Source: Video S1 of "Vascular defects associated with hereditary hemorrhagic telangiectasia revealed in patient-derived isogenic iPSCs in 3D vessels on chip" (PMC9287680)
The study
The authors model hereditary hemorrhagic telangiectasia type 1 (HHT1), a blood vessel disease caused by ENDOGLIN (ENG) mutations. From one patient with mosaic tissue they made isogenic human iPSC lines with or without the heterozygous nonsense mutation ENG c.1678C>T, turned them into endothelial cells, and grew these with primary human brain vascular pericytes in 3D microfluidic chips, where they form microvascular networks.

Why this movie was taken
Fluorescent beads were perfused through the networks to test the vessels. Left panel: HHT1 WT (healthy isogenic control). Right panel: HHT1 c.1678C>T (mutant). Blue is the beads, labelled 10 µm; they are added particles, not a cell marker. The grey image shows the chip and network without a fluorescent cell label (probably transmitted light; not stated). Scale bars 200 µm. No clock is printed, and frame interval and playback speed are not given; many frames are repeats.

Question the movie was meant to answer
Do beads travel within the networks, along what paths and how fast, and is their movement alike or different in the two panels?

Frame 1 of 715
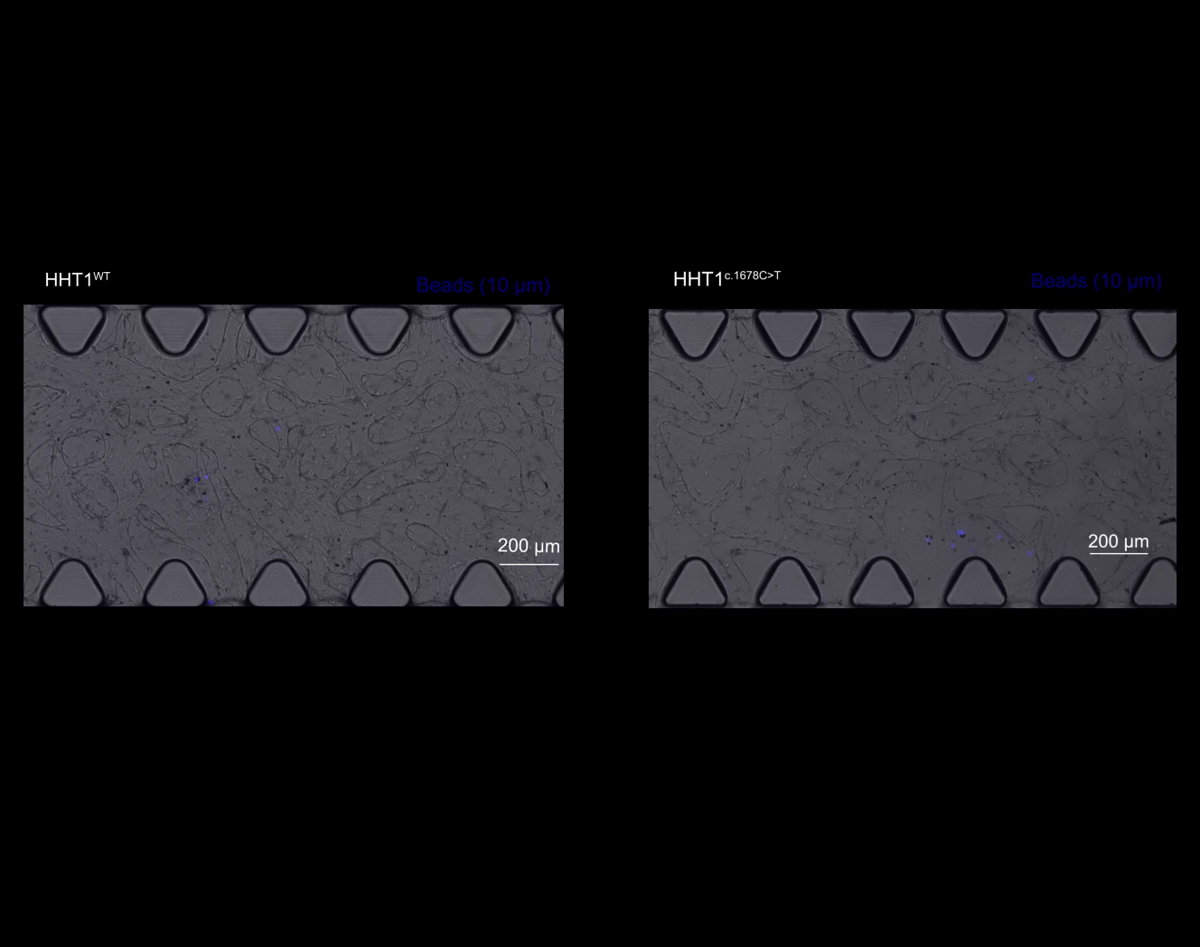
Human iPSC-derived endothelial cells, grown with brain pericytes, have built a branching microvascular network in each chip. Smooth dark outlines, probably vessel walls, enclose rounded or elongated islands that are most likely gel matrix, with the lumens running between them. In chips of this type, the triangular posts hold the gel between two medium channels, and vessels that open between the posts let a pressure difference drive flow through the network.

Endoglin is an endothelial co-receptor for BMP9/TGF-β-family ligands that helps vessels mature, respond to flow and recruit mural cells. The c.1678C>T nonsense allele probably lowers its dose. The beads test whether this changes perfusion: at 10 µm, they should be too large for the gel mesh or intact cell junctions, so sustained travel would require connected, open lumens. Their speed would reflect driving pressure as well as vessel width and resistance.

Both genotypes have formed extensive networks, and no gross failure of the mutant is obvious at this resolution. Only a few beads are present: the WT has a small group beside a dark clump, probably cells or debris, while the mutant has a loose group near the lower posts. One frame cannot separate flowing beads from lodged ones, so perfusion is still untested.

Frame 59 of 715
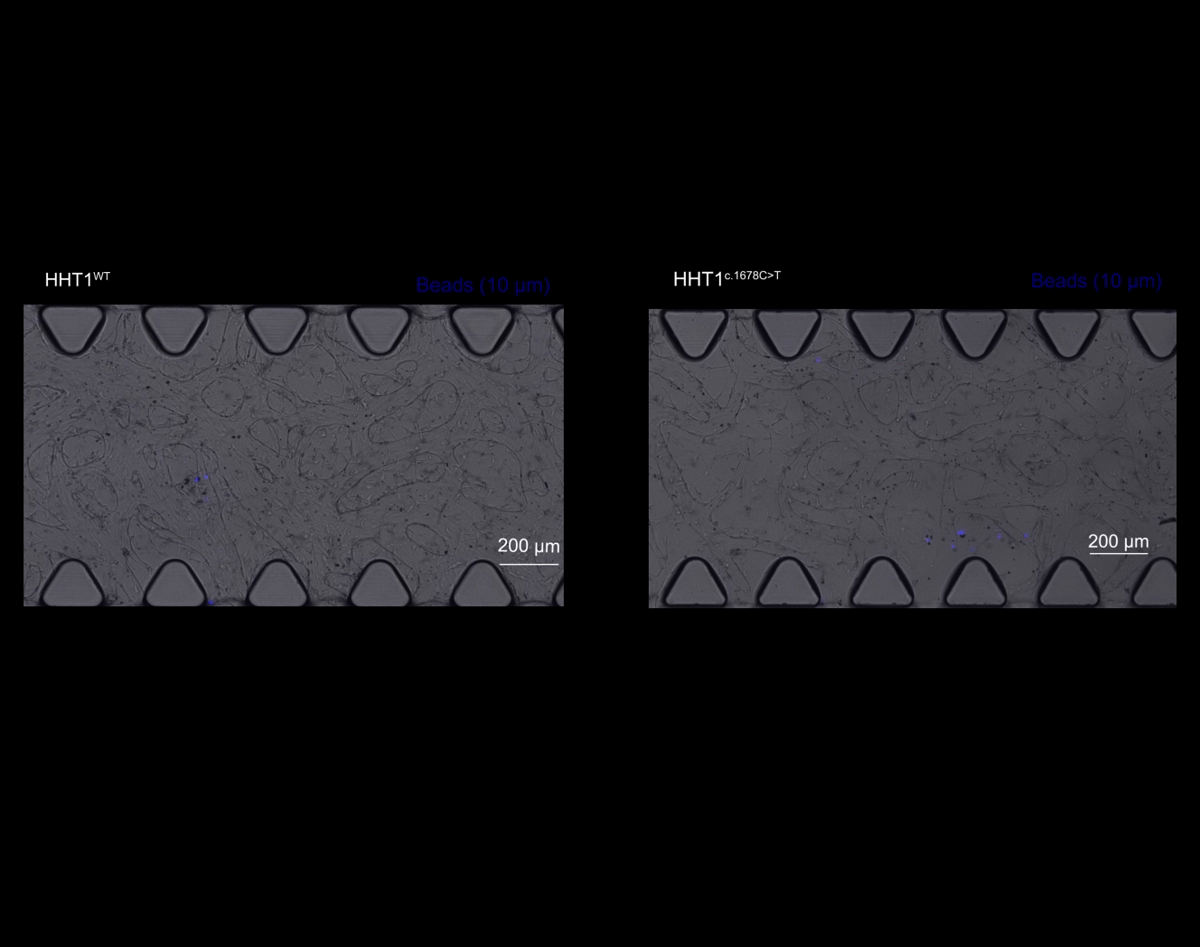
Fluid is moving through both networks. In the mutant, one bead runs just inside the upper row of posts for about 0.75 mm, averaging roughly 0.016 mm per movie frame. Its path is smooth: it rises into the mouth of one gap, curves back out beneath the next post and carries on along the row. So it is probably held in one connected lateral lumen that bypasses that opening. It travels at about half its average speed through the arch at the gap, as expected if the lumen is wider there.

In the WT, the isolated mid-network bead is carried about 0.3 mm toward the upper posts within the first four frames and is gone. Later, what is probably a single bead appears above a lower post, runs sideways below a long matrix island, then turns and climbs most of the way across within twelve frames, at roughly 0.04-0.14 mm per frame. This is several times faster than the mutant bead, but driving pressure and frame timing may differ between the chips.

The WT beads beside the dark clump stay put, as do most of the mutant's lower group, so these are probably lodged or in stagnant segments. One mutant bead at the group's edge creeps a few hundredths of a millimetre. Vessel outlines do not change in either genotype.

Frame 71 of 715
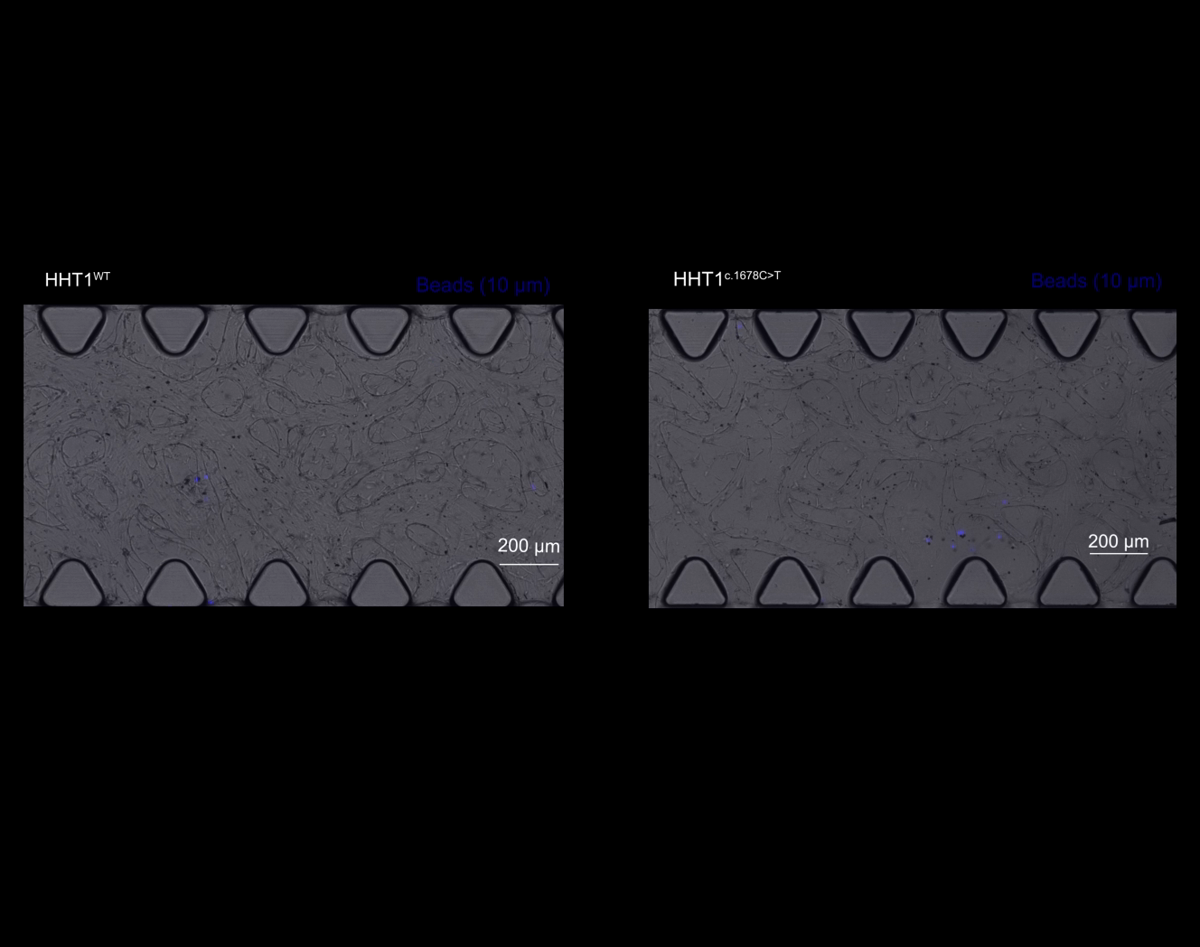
Both networks now carry moving beads, so each has at least some connected, open lumen. In the mutant, the bead that had been running beside the upper posts continues along them, then turns into the gap between two posts and is gone, probably leaving through a vessel that opens to the upper channel. It covers roughly 0.3 mm net over the interval. A second mutant bead, at the edge of the lower group, moves about 0.13 mm into the network, speeding up abruptly after its earlier creep, so it was not permanently lodged. Both head toward the upper channel, consistent with pressure driving flow from the lower side.

In the WT, a bead enters at the network's edge near the lower posts, passes the flank of a rounded matrix island and reaches the upper part of the network, roughly 0.55 mm in four frames if it is one bead. A second bead then appears on the lower part of the same route. WT flow therefore also runs from lower to upper side, and this bead outpaces the mutant ones about fivefold per movie frame. Driving pressure and frame timing are unknown, so this does not yet show an effect of genotype. The WT beads beside the dark clump remain fixed, and vessel outlines are unchanged.

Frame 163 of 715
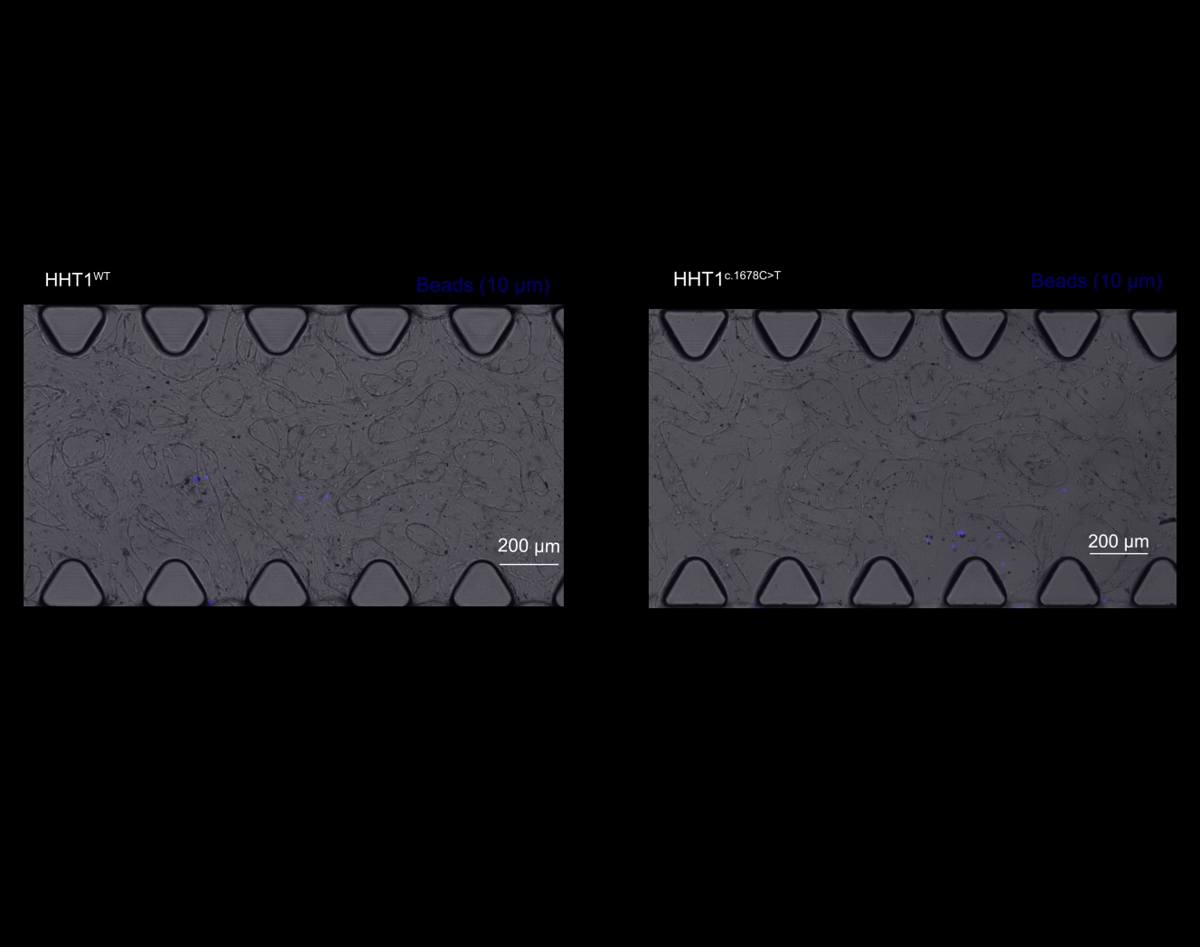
The mutant network now carries one bead all the way across. It enters from the lower channel between two posts, creeps beside the lower group, then speeds up and travels about 1.3 mm in 40 frames, roughly 0.03 mm per frame, leaving by the same upper gap as the first bead. The bead released earlier from the lower group instead turns sideways and slows, covering only about 0.2 mm net. Both pass the same place above the lower group before parting, so the inlet lumen probably divides there into branches of very different flow. More beads arrive at this same gap between the lower posts.

In the WT, beads rise inward through several different lower gaps within this interval and climb separate lumens toward the upper posts, mostly at about 0.02-0.08 mm per frame. One drifts sideways through mid-network and others climb around the matrix islands at the network's end. One bead rises about 0.4 mm to the dark clump, slows and stops against a lodged bead, so this obstruction borders a perfused vessel and can trap beads. WT transit looks brisker and more widely spread than mutant transit, although the crossing mutant bead reaches speeds within the WT range. Most of the mutant's lower group stays put.

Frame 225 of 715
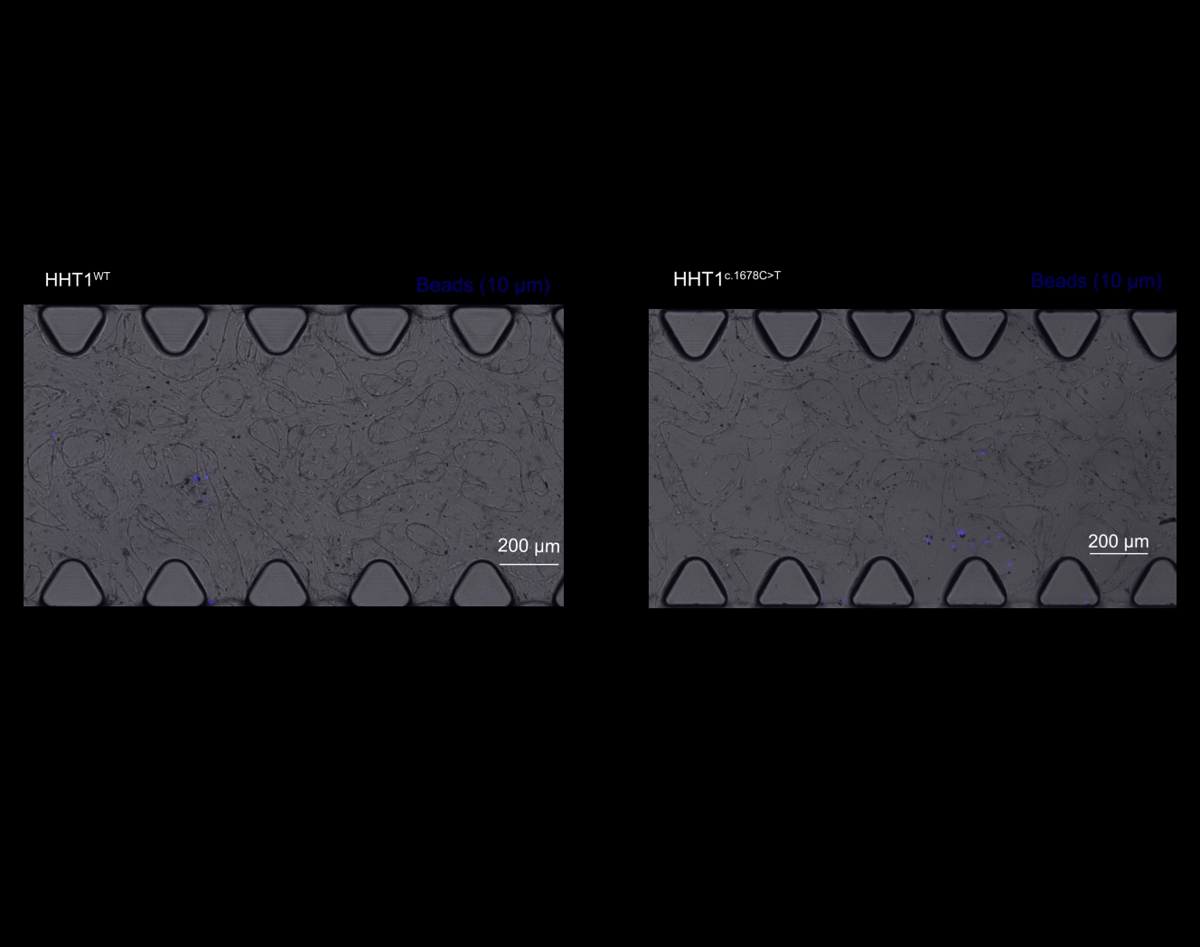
The mutant network carries one bead along a curved vessel. The bead that crept earlier climbs one flank of an oval matrix island, passes over its top and descends the far side, covering roughly 0.4 mm and running fastest over the top, at about 0.01 mm per frame. Following the island's outline suggests confinement in a lumen; its final downward leg shows that network geometry, rather than the overall pressure direction alone, sets the local course.

Two other mutant beads follow each other inward from a gap between the lower posts, supporting entry from that channel. They advance more slowly still, and the leader decelerates as it curves toward the stationary group, probably in a wide or poorly drained segment.

In the WT, transit is several-fold faster. At one end a bead enters beside a lower post, hesitates, then climbs past an irregular island toward a rounded one at up to about 0.05 mm per frame. Near the opposite end another covers roughly 0.65 mm along its path in ten frames, upward from a lower gap, while a third climbs through mid-network. These routes start at different lower gaps, so several inlets feed the WT network. The clump-associated beads stay fixed.

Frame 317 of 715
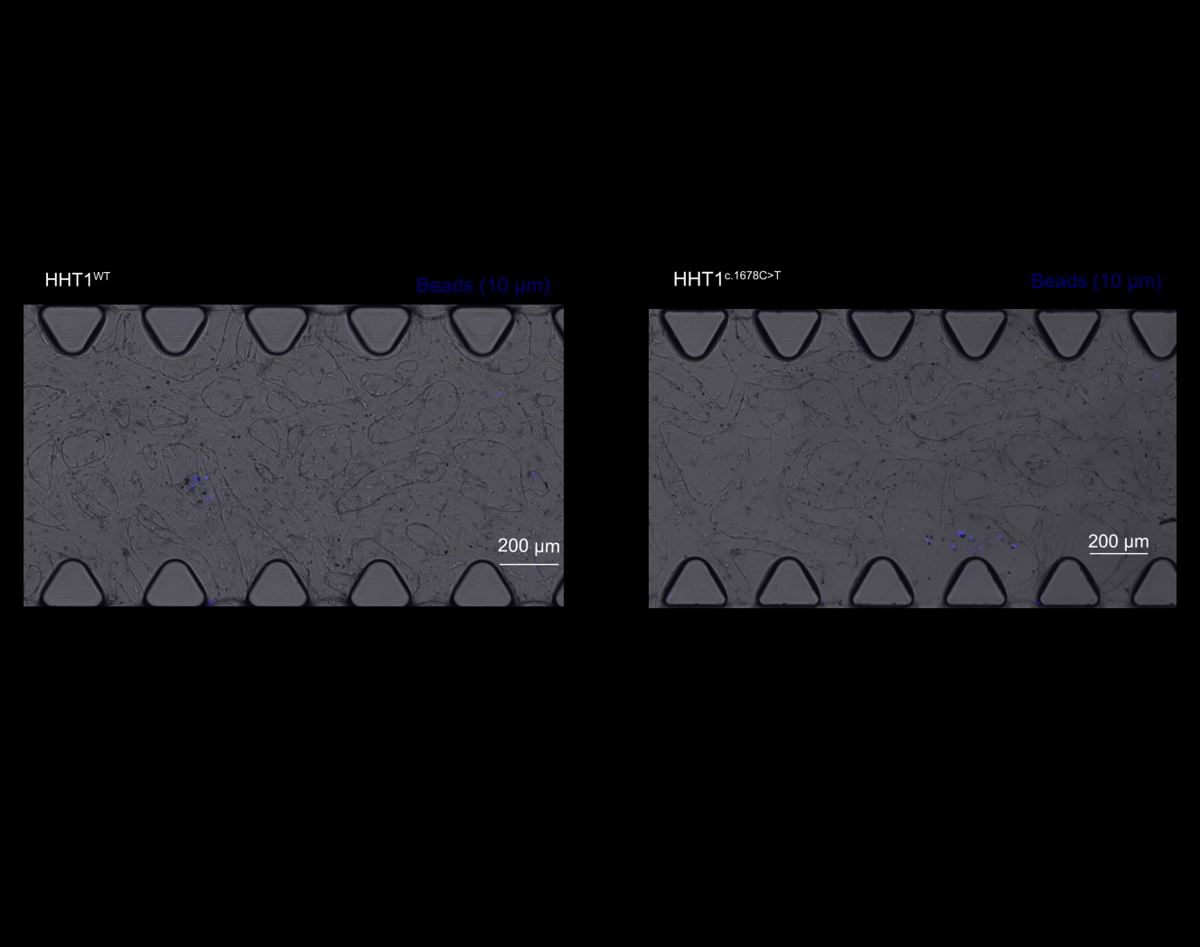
The WT network is fed through several lower gaps at once. Near one end, beads enter between lower posts and repeatedly climb toward the upper posts at about 0.04-0.1 mm per frame, under the same lower-to-upper direction as in the mutant. Elsewhere a bead passes close beside the dark clump without stopping and continues more than 0.5 mm toward the upper posts, so an open lumen runs alongside the obstruction. Two later beads are less lucky: both rise toward the clump, and one comes to rest inside it while the other slows along its flank. The clump-associated group is therefore growing.

In the mutant, the bead beyond the oval island runs sideways, then turns up and leaves through the same upper gap as the earlier mutant beads. It covers about 1 mm in roughly 40 frames, with stretches near 0.03 mm per frame; that is brisk for this network, but only in the slower part of the WT range. The trailing bead near the stationary group creeps only about 0.07 mm over the whole interval, and another newly arrived bead curves slowly into the group, supporting a poorly drained pocket there. WT passages are more frequent, but bead loading could explain that.

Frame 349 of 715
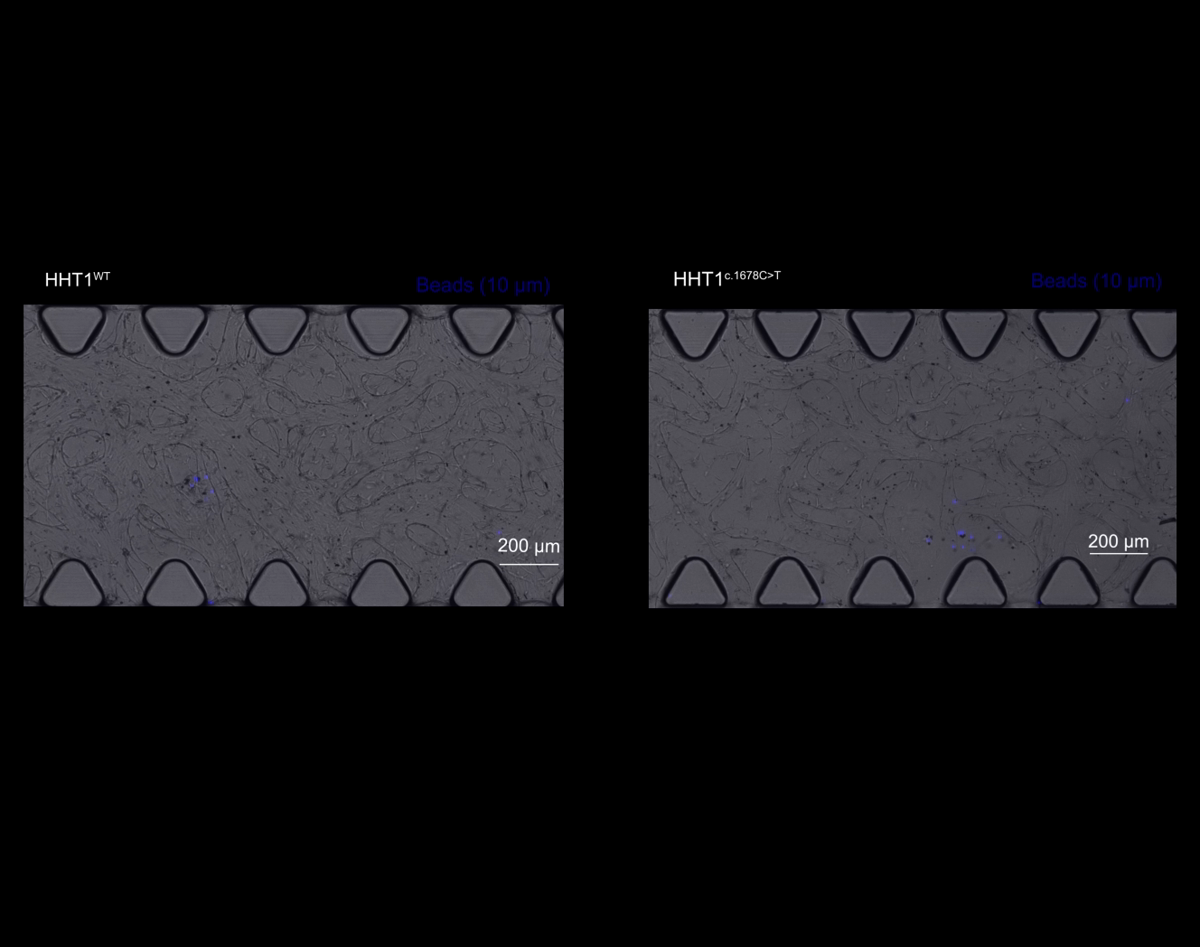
The mutant's inlet divides into a conducting limb and a stagnant pocket. One of the beads creeping up from the lower posts reaches a visible vessel wall above the stationary group, abruptly speeds up, passes over that wall and runs sideways, about 0.2 mm in all. Another bead stays below the wall and drifts only about 0.06 mm farther into the group. Probably the slow bead joined faster flow at a junction rather than being freed from a plug; an earlier bead sped up at almost the same place. The group then collects whatever enters the other limb.

At the far end of the mutant, another bead drifts about 0.13 mm diagonally inward, away from the upper posts. Branch geometry or a local pressure difference probably sets this course, so not every lumen carries flow straight toward the upper channel.

In the WT, both mid-network beads are gone by the next view, and later one appears at the same lower-post entry and rises about 0.25 mm in six frames, supporting repeated brisk transit there. The bead that had been slowing beside the clump also comes to rest, so the clump has now gained two beads in quick succession.

